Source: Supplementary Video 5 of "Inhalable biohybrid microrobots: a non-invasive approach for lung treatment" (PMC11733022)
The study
The authors use the single-celled green alga Micromonas pusilla (about 1.2 µm body, one flagellum), which they call an "algae robot", as a drug carrier for the lungs. A jet nebulizer turns a suspension of the algae into an inhalable aerosol, and they test how the algae swim, survive and behave in mouse lungs afterwards.

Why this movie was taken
It is part of choosing the nebulizer settings. Algae (stated loading for this test 10^8 per mL, in PBS) were aerosolized at air flows of 4, 6, 8 or 10 L/min, collected in simulated lung fluid and filmed at 22 °C under a 20× or 40× objective. Red is the algae's own chlorophyll fluorescence (Cy5 channel); no dye or drug particles are mentioned for this test. The conditions appear to follow one another, each labelled on screen: the first frame reads "Before nebulization" (no algae visible yet) and the last "Post nebulization, air flow rate: 10 L min-1"; the order in between was not checked. Scale bar 20 µm. No clock is seen, and frame interval and playback speed are not stated.

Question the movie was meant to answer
Does the nebulizer air flow rate affect how the algae move, and if so, how?

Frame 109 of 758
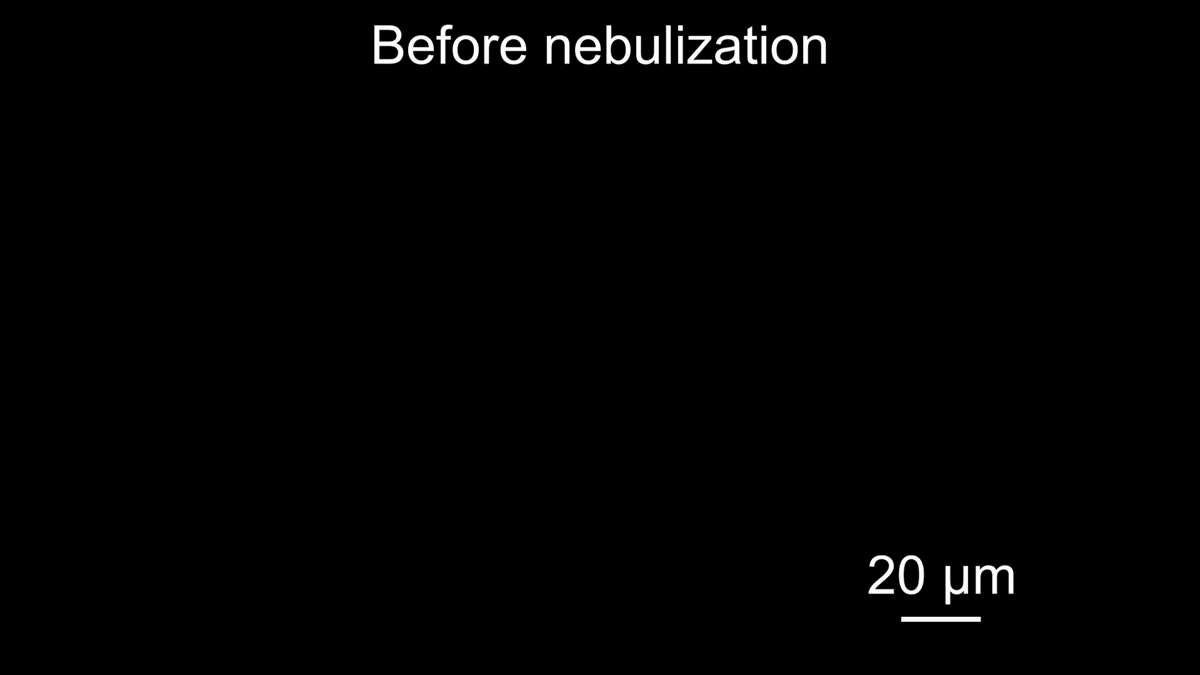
The system is a suspension of Micromonas pusilla, a marine green alga about 1.2 µm across. From other work, each cell is wall-less and carries a single chloroplast, a single mitochondrion and one flagellum, whose short motor-bearing base extends into a long, thin hair point. Dynein in the base, fuelled by ATP, drives the flagellum and pushes the cell along. At this size viscosity dominates, so a cell that stops beating stops at once and only jitters by Brownian motion, or drifts with the fluid.

Jet nebulization tests this machinery by tearing the liquid into droplets, and faster air should probably shear cells harder. That could snap flagella or rupture the bare membrane; alternatively, cells this small may be largely spared. Chlorophyll fluorescence will reveal where plastid-bearing cells are, but directed movement is the better evidence that flagellum and energy supply still work.

The label places us before nebulization, the untreated baseline, yet no chlorophyll signal appears, even in the close-up. At the stated 10^8 cells per mL, a 10 µm-deep layer of this field should hold roughly 50 cells, so the darkness more likely means the recording has not started than that algae are absent. Nothing can yet be said about their swimming.

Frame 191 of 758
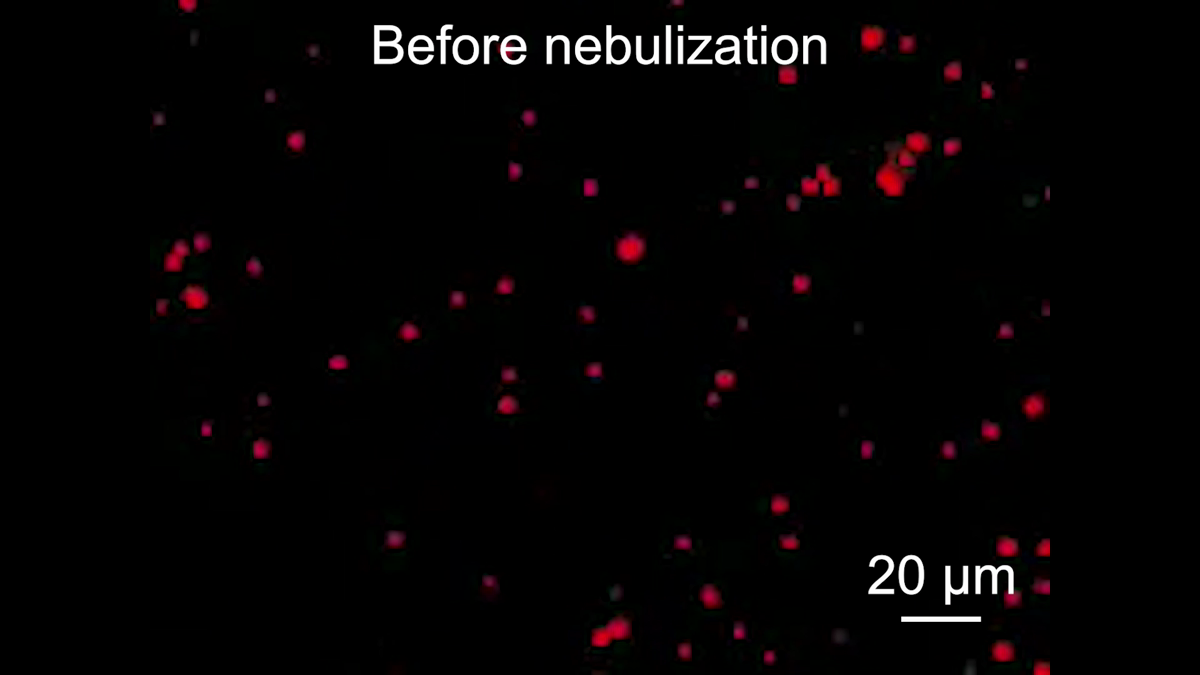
Before nebulization, the algae are swimming. About 95 chlorophyll-bearing cells appear once the dark start ends, about 65 remain in view by this frame, and most can be followed from frame to frame. Neighbours head in every direction at once, which no shared current can produce, so the single flagellum is almost certainly driving them.

Two kinds of path stand out. About half of the swimmers run nearly straight, covering about 2.4 µm per frame. About a third loop clockwise in this view, on circles of roughly 4 µm radius at about 1.9 µm per frame, and many close a full lap. From other work, swimmers whose propeller and body counter-rotate circle near a surface (PMC4438609), so the loopers are probably beside the glass; a cell pivoting on a tethered flagellum could trace a similar circle.

About nine cells hold their positions, probably stuck to the glass, and viability cannot be judged from that. Close groups form and disperse as paths cross. Differences in brightness and apparent size, including one ringed cell, probably reflect depth of focus or overlap more than chlorophyll content.

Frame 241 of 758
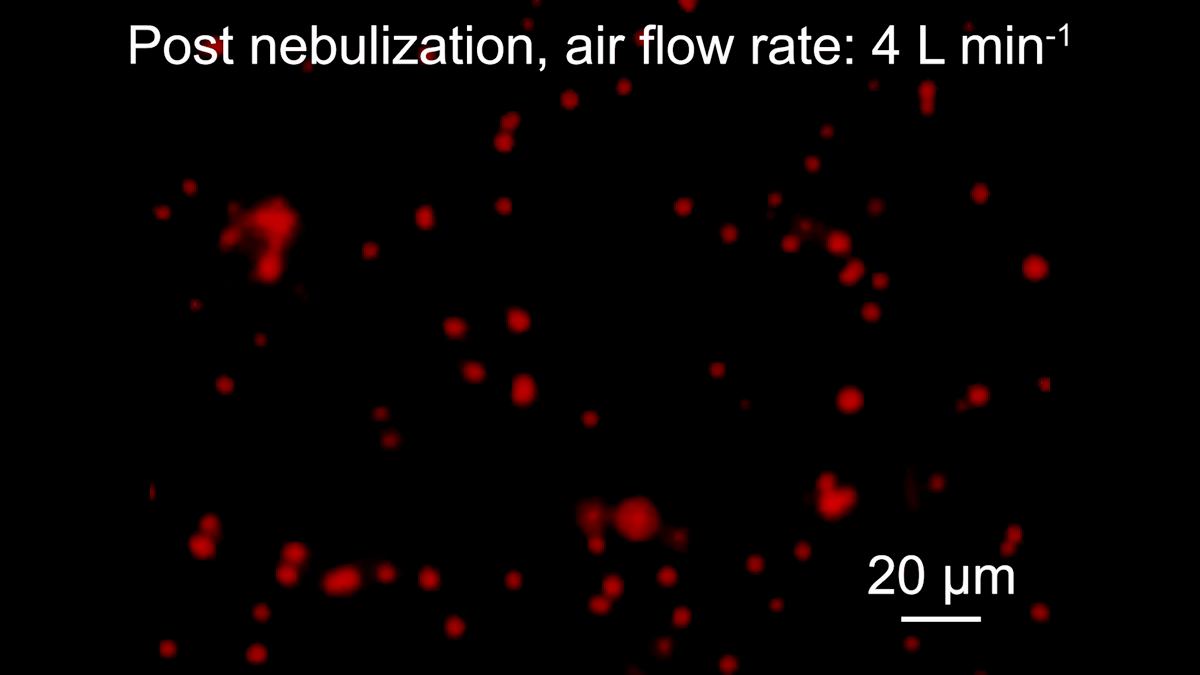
The untreated algae keep swimming until the end of their sequence: straight runners cover about 2.7 µm per frame, while others loop clockwise on small circles and a cell at the edge of the field stays fixed. Nothing suggests that they are running down. The jump to 4 L/min is a change of sample, and no cell can be followed across it.

In the nebulized sample, many algae came through the lowest air flow as discrete, plastid-bearing bodies: about 90 chlorophyll signals are visible, more than the 65 or so at the end of baseline. This argues against wholesale rupture, but not for full survival, because any dilution during collection is unknown and chlorophyll can fluoresce in dead or flagellum-less cells.

A few broad, blurred patches, the largest about 20 µm across, exceed most baseline groups. They may be cells overlapping at different depths, or algae sticking together after shear or transfer into simulated lung fluid; clumps should persist, whereas swimmers should separate. One moment cannot show motility, so the effect of 4 L/min on swimming remains open.

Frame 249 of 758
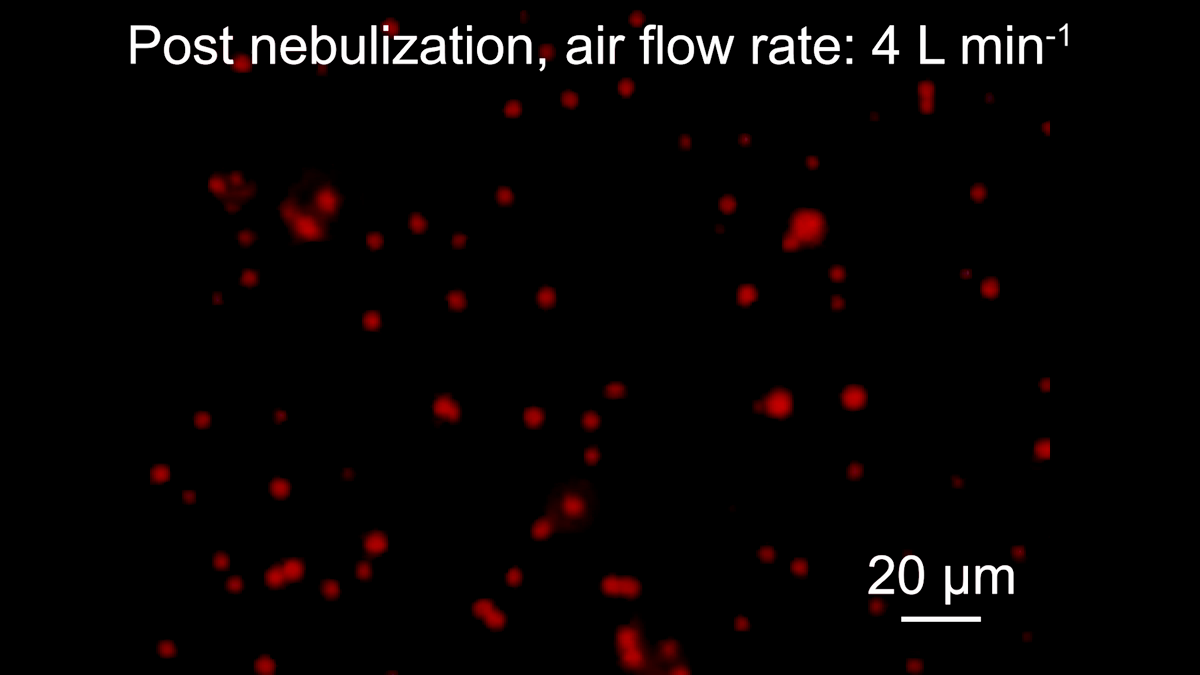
After nebulization at 4 L/min, most of the algae are still moving under their own power, so the lowest air flow has left flagella and ATP supply working in many cells. Over these eight frames, several run 20 to 27 µm almost straight on different headings, while several single cells and one close pair hold their places among them, probably attached to the glass.

The largest patch loosens into a crowd of cells, then parts into two smaller groups roughly 20 µm apart, one on each side of its earlier position. A uniform current would have carried the patch along intact, so this too favours independent swimming. A second large patch dwindles to two cells and a faint haze, while new close groups appear elsewhere. This weakens my earlier idea of firm clumping after shear: most large patches are probably transient crossings or loose gatherings, though small groups may still cohere. Straight runners cover about 2.6 µm per frame, much as at baseline, so no slowing is evident if both samples play at the same rate.

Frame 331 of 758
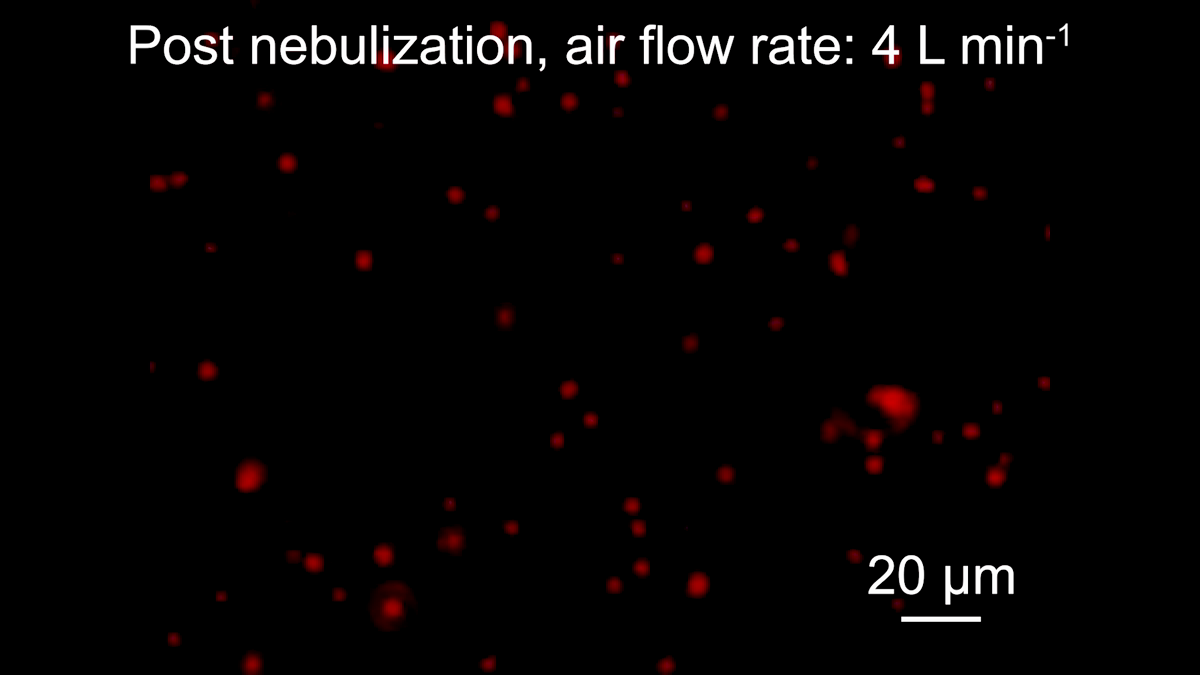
The algae nebulized at 4 L/min keep swimming through this stretch and repeat the two baseline behaviours. Some run nearly straight, on all headings, at about 2.5 µm per frame; others loop clockwise on circles of roughly 4 µm radius at about 1.7 µm per frame, many completing a lap. This flow has therefore not visibly changed speed or steering, which suggests that flagella and their torque survive intact in many cells. About nine cells and pairs hold their places, probably stuck to the glass.

Movement is uneven between cells. One broad, ringed signal travels more than 120 µm along a nearly straight path at about 3.5 µm per frame, faster than most, and is probably an out-of-focus swimmer or a few cells moving together. Meanwhile a bright cell creeps only about 10 µm before a crowd surrounds it. A uniform current should carry both alike, so the slow cell is probably tethered. Whether its slowness reflects shear damage, attachment or normal variation cannot be told here.

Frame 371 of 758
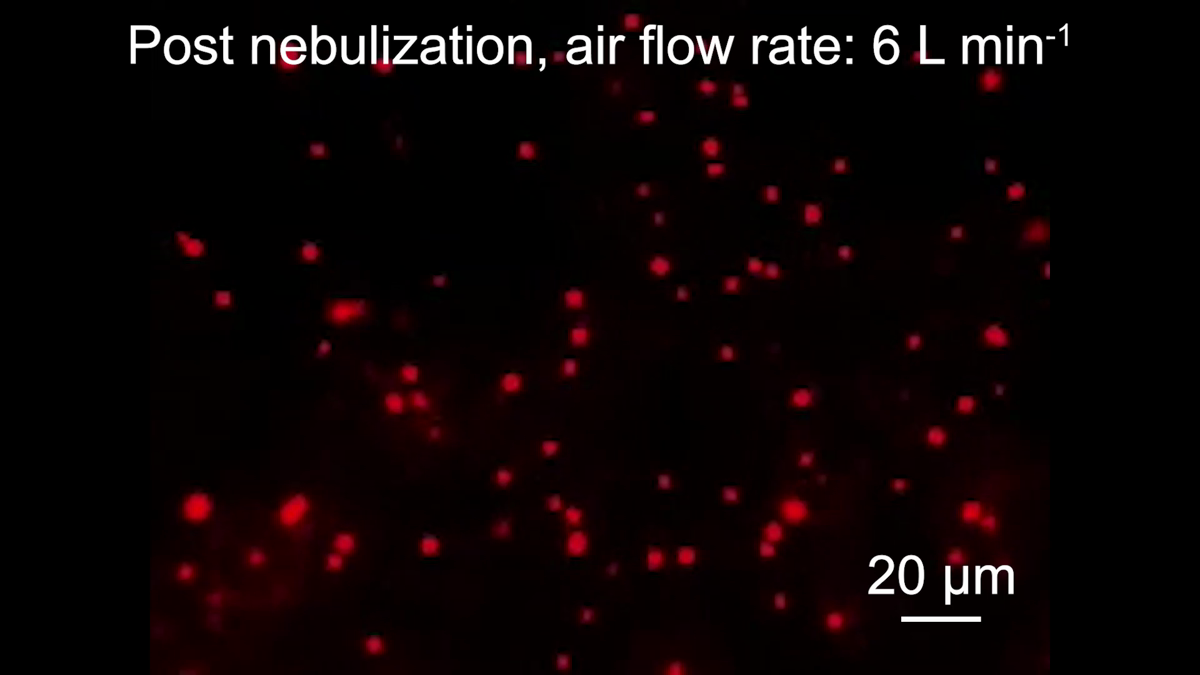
The algae nebulized at 4 L/min swim until their sequence ends, straight runners still covering about 2.4 µm per frame while others loop clockwise, so motility shows no sign of running down. The crowd around the bright, slow cell disperses: most of its members leave, while the bright cell stays within a micrometre or two. Neighbours departing past a fixed cell suit swimmers passing an attached one, so its slowness looks more like sticking than shear damage. Chlorophyll signals fall from about 75 to 50; attached cells dim only slightly, so most of the missing cells probably swam or drifted out of focus. Nothing shows them bursting.

The 6 L/min algae are a new sample. About 90 discrete, plastid-bearing cells are visible, mostly single or in small groups, so stronger airflow has not caused wholesale rupture. A faint haze lies around some cells. It could be pigment or plastid fragments from broken cells, but out-of-focus algae or a different exposure would look alike, and brightness cannot be compared between samples. Whether these cells swim is not yet known.

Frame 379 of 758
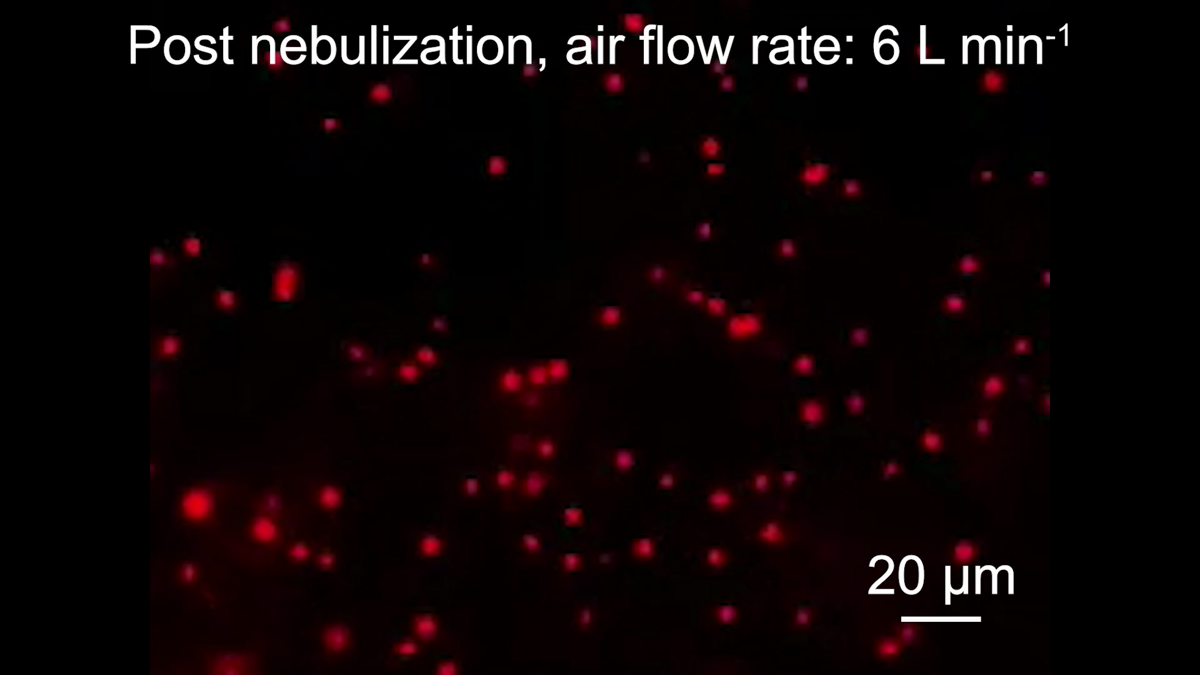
Algae nebulized at 6 L/min are still moving, and neighbours head in different directions, so self-propulsion is the best explanation: many flagella and their ATP supply probably survived this flow too. A uniform current cannot make two cells about 18 µm apart approach each other from opposite sides, yet two near the left edge do so, then shift away as one elongated body. They may be overlapping at different depths or briefly in contact. A nearby cluster does the reverse, breaking into separate cells, two of which leave in roughly opposite directions.

Several cells, including a large bright one and a close pair, hold their places among these movers, probably attached to the glass. Similar cells appeared before nebulization, so sticking need not signal shear damage.

The haze fades in some places and appears near other cells, which favours out-of-focus algae over debris from rupture, though drifting fragments remain possible. The few straight runs cover about 2.3 µm per frame, close to the earlier samples, so no marked slowing is seen if playback is matched.

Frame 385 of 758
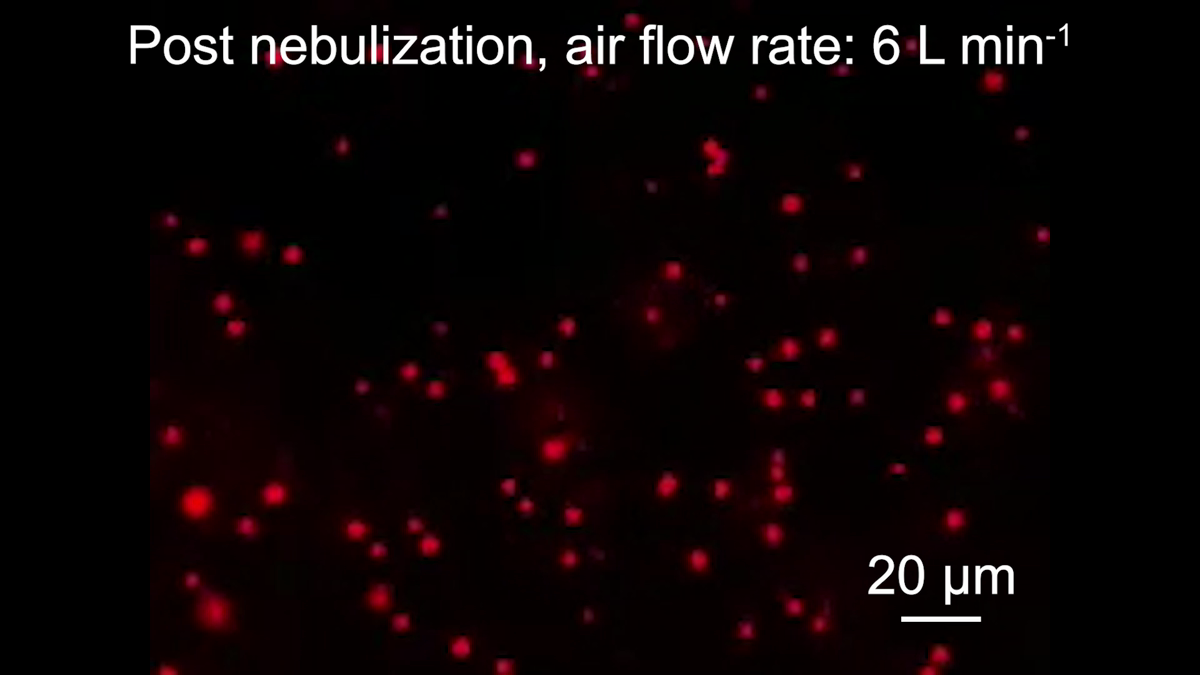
The algae nebulized at 6 L/min are swimming along smooth arcs, which strengthens the case that this flow left working flagella. Two cells about 12 µm apart meet, overlap for a moment, then continue in opposite directions, and other neighbours diverge while several cells stay fixed among them; no single current could do all this. The elongated body seen earlier now parts into two cells about 10 µm apart, so it was an overlap or brief contact, not lasting adhesion.

Several cells, well apart and heading different ways, all bend clockwise in this view. From other work, the central microtubule pair of *Micromonas* rotates inside its hair point, and other swimmers with rotating propulsion circle near surfaces because body and flagellum counter-rotate. A similar torque near the glass probably bends these paths.

Some cells cover 15 to 18 µm in roughly even steps, others much less. That spread could reflect depth, attachment or damage, and without a time base no speed follows.

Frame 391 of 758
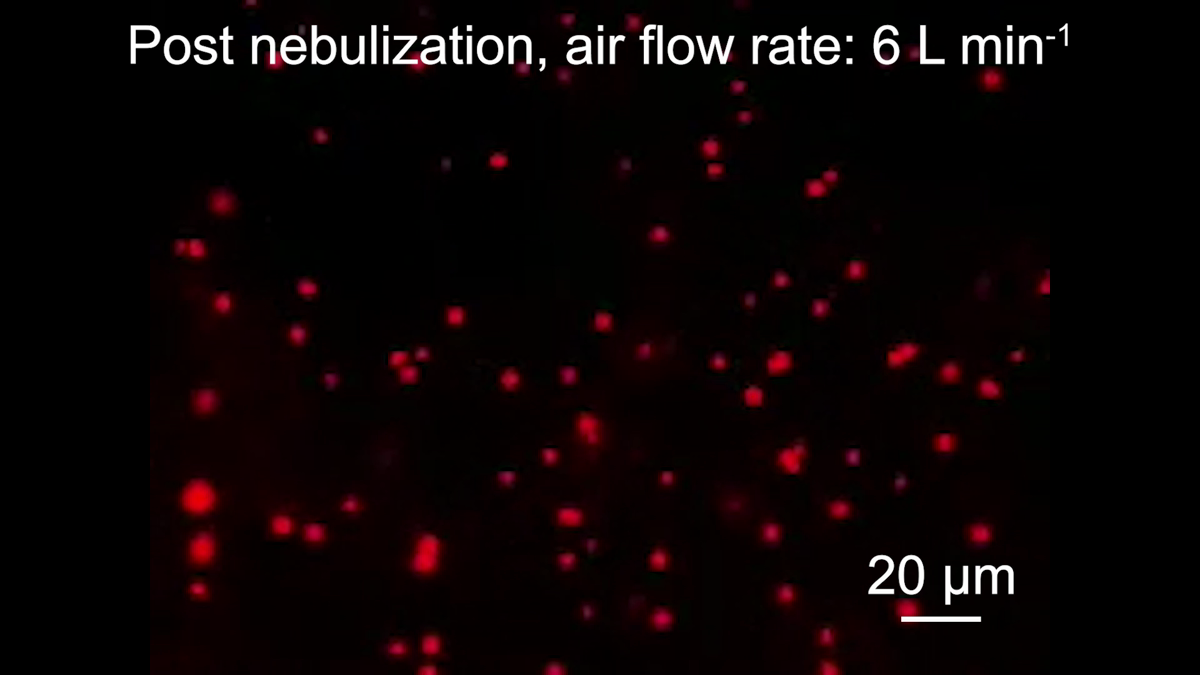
The algae nebulized at 6 L/min keep swimming in curves. One cell, next to the large fixed one, turns clockwise through well over a quarter-circle of roughly 4 µm radius, travelling about 14 µm but ending only 8 µm from its start. Another curves the same way around a cell that stays put, and two cells pass in opposite directions beside a stationary pair. The shared turning sense supports a propulsive torque near a surface, though the surface is still a guess. Such bending suggests flagella still driving the cells, as neither drift nor Brownian jitter would produce it so smoothly.

This refines my earlier reading of uneven step lengths: a tightly turning cell can swim well yet gain little ground, so short net displacement need not mean attachment or damage.

The central haze appears to tighten into a compact signal, probably an alga entering focus, which further weakens the debris explanation. Several cells now overlap, but such contacts have separated before.

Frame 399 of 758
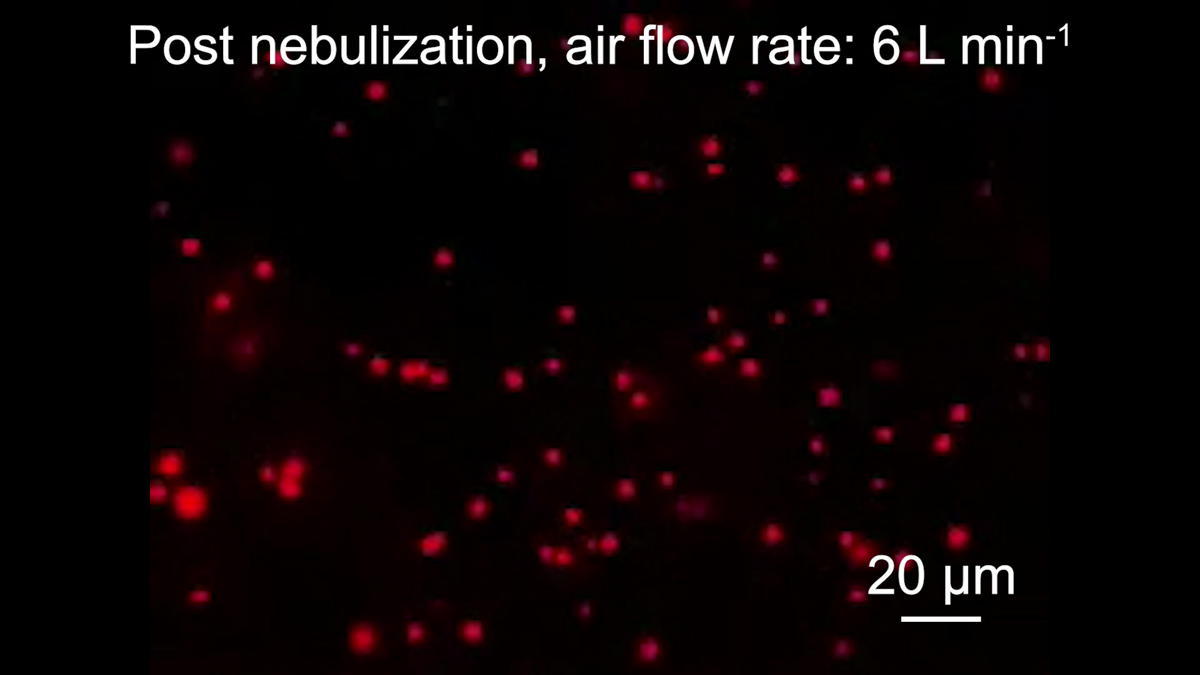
Algae nebulized at 6 L/min keep crossing, overlapping and separating, so working flagella remain the best explanation. A bright cell next to the large fixed one approaches from below, overlaps it and emerges on its far side, about 22 µm along, leaving that cell essentially in place. Nearby, three cells converge into one signal, then begin to reappear separately, while another compact cluster loses a member that ends about 15 µm away. These encounters point to transient overlap rather than permanent clumping, though a pair left behind may still be touching.

One cell gives the clearest test of the haze so far: it advances about 17 µm while its compact chlorophyll signal spreads and dims into a diffuse patch. It is probably swimming out of the focal plane, since rupture or chlorophyll loss would not explain such steady travel. Haze therefore need not be shear debris. Well-separated cells still bend clockwise, and straight runs still cover about 2.4 µm per frame, as in the earlier samples.

